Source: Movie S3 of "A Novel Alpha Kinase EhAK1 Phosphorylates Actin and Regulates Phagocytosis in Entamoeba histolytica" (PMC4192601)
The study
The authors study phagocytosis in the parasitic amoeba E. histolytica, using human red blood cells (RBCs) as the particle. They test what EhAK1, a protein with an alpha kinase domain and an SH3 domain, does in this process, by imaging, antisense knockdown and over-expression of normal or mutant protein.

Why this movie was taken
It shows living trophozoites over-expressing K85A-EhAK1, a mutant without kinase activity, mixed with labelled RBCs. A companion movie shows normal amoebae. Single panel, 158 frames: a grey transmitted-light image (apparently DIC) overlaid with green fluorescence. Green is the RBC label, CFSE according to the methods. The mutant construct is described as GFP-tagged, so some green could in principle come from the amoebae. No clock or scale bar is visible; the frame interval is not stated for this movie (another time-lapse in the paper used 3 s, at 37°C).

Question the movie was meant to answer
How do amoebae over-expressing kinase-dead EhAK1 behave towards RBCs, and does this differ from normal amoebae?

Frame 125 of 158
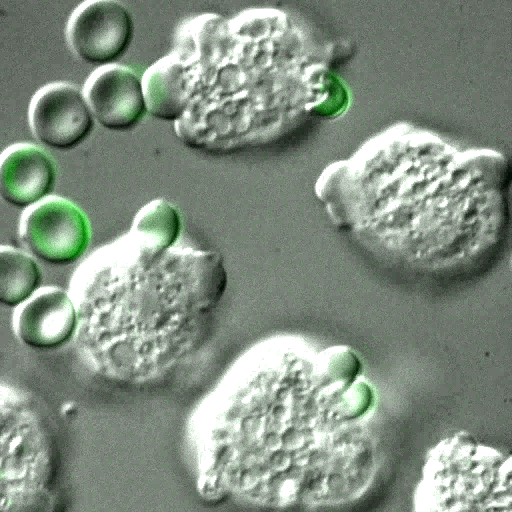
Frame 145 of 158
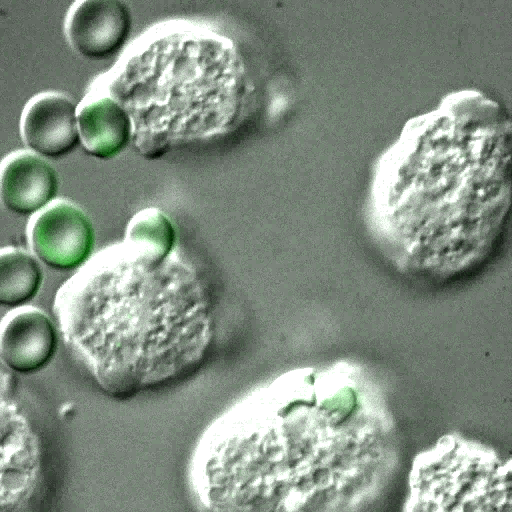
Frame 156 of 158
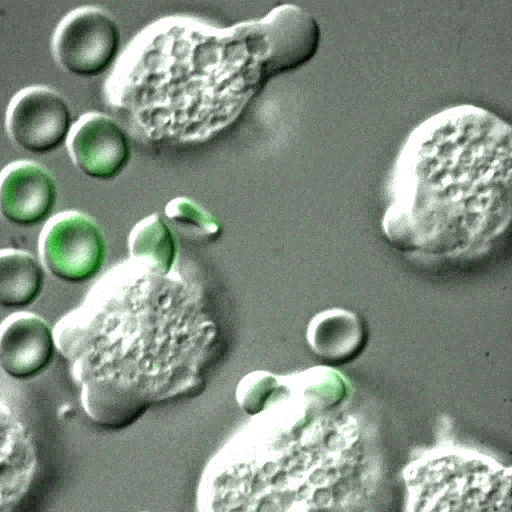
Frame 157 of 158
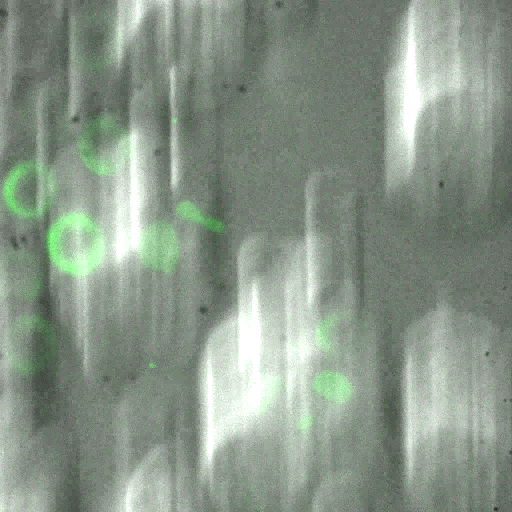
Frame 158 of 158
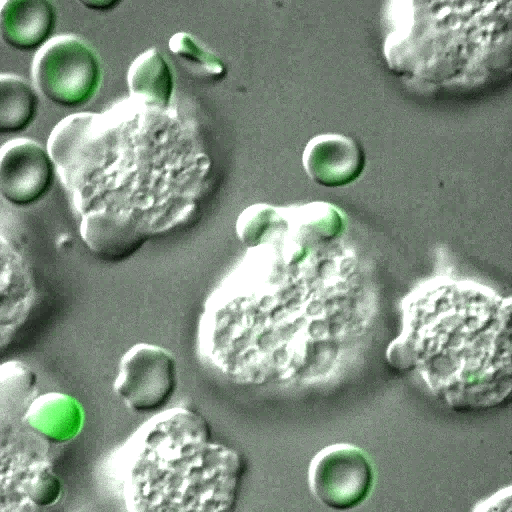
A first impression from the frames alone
A piece of prey may separate from the red cell in the last frames. Frames: at 156 a faint elongated CFSE patch lies at the inner side of the right-hand prey. At 157 a compact spot is separate from the oval prey label. At 158 a spot lies over the granular cytoplasm below the junction of the two prey and has moved with the amoeba. Known: E. histolytica bites pieces from human cells (trogocytosis). Inference: a drawn-in tip may have pinched off, so biting could survive where whole-cell uptake fails. The three frames differ in focus and position, so continuity with the prey is not shown.

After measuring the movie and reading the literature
Separate glowing body beneath prey, origin unseen
In the last frames one small glowing body brightens inside or against one mutant amoeba beneath its attached red cells, but it already stands apart when it can first be made out and a similar body occurs in a normal amoeba, so the movie does not show a piece being bitten off.

Did an amoeba over-expressing kinase-dead EhAK1 bite a piece from a red cell as the movie ended? The tests that would decide it come first: scission was not seen (0 of 1 body), prey loss could not be measured through the saturated grey image, depth is unknown, and neither movie gave me a clear scission to calibrate against.

The body itself is real. Beneath the paired prey of one amoeba, label rises from a faint haze (18.5 at frame 154, against 13 in control boxes) to 22, 33, 38 and 54 at 155-158. As a compact component it is first detected at 155, one frame before the reader's onset, and at 156 and 158 it sits on a body in the grey image.

It is at least largely apart from the prey. In frame 157, where the fluorescence is sharp and little is saturated, the highest level linking it to the right prey is 18.0, against 12.5 for plain cytoplasm and 46.8 in the spot. A weak link, up to about 14% of the spot's excess, is therefore not excluded. At 158 a bright link could hide under saturated pixels. That goes against calling it detached.

The pinching-off is not seen. The body stands apart when first resolved and stays 41-46 pixels from the prey while it brightens. Gradual entry into the optical section fits this; tilt or movement of the amoeba is inferred, since sharpness of the field hardly changed. The body also lies directly under the right prey and matches its brightness (64 against 67), which favours a bite.

Nor is such a body special to the mutant. This amoeba held another at 101-122, and one normal amoeba in Movie S2 held a small bright body in 11 of 13 sampled frames. I compare no rates. The paper's fixed cells show about 12 ingested red cells per 50 K85A amoebae at 8 minutes, against 36 in controls, so internal label is expected.

I give about 50% to a body already separate, 23% to a bite, 23% to a still-attached tip, and 4% to GFP or artefact. Biting of human cells by this parasite is established. The nearest opened paper separates biting from red-cell uptake with another kinase, in the opposite direction, and could not clearly see red-cell biting. What would be new, biting that continues when EhAK1 activity is impaired, is untested here. It needs membrane-labelled red cells, z-stacks, and fragments counted in both strains.

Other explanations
1. Bite (trogocytosis) from the right prey, pinched off by about 155: about 23%. For: brightness (64 v 67), position, gap at 157. Against: 0 of 1 scission seen; apart when first resolved; distance constant; prey loss not measurable. 2. Still attached inner tip of a prey, joined out of plane or under the saturated strip: about 23%. For: residual link level 18.0 at 157, possible hidden link 53.5 at 158, prey deformed at 140-150. Against: any link in the 157 section is at most about 14% of the spot's excess. Within the best explanation, the specific idea that it is the inclusion of 101-122 returning is not supported: rigid rotation with the prey pair misses the spot by about 75 px (calculated), though cytoplasm streams. 3. GFP-K85A patch: about 3%. Fixed, antibody-stained GFP fusions can look punctate (Fig. S4), but here cytoplasm is only 1-3 grey levels above medium. 4. Noise, compression or channel shift: about 1%; four frames plus a grey-image body speak against it.

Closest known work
Nearest: PMC5524646 (opened): the E. histolytica kinase EhAGCK1 acts in trogocytosis of live cells but not in red-cell uptake; it cites red-cell trogocytosis as reported and says its authors could not clearly detect it by microscopy. Same: a kinase separates biting from whole uptake. Differs: another kinase and the opposite direction. Left as new: only the untested idea that biting of red cells continues when EhAK1 kinase activity is impaired. Others opened: PMC8616307, review, partial red-cell ingestion in other amoebae; PMC4703981 and PMC4672914, EhAK1 follow-ups, no trogocytosis test of K85A in the passages searched; PMC3531509, scission factors in red-cell uptake; PMC4066688, red-cell uptake video, no fragments in the passages read; PMC7409237, background. Abstracts only: PMC6495370, PMC5574710, PMC8941920, bites of live human cells.

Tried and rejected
Noise and channel offset: rejected. 'Nothing there before 155': my own first reading, withdrawn, since a faint rise exists earlier. 'No bridge': narrowed to 'at most about 14% of the spot's excess in the 157 section', and left open at 158. Automated red-cell registration by centroids: unusable because other cells entered the boxes. Automatic spot counts in S2 v S3: run, but the filter also takes prey and free red cells, so no rates are compared. Label lost by prey: not measurable through saturation. Stage-wide focus jump at 154-155: not supported. A known scission event to calibrate the test: none found, so failure to see scission is weak evidence.

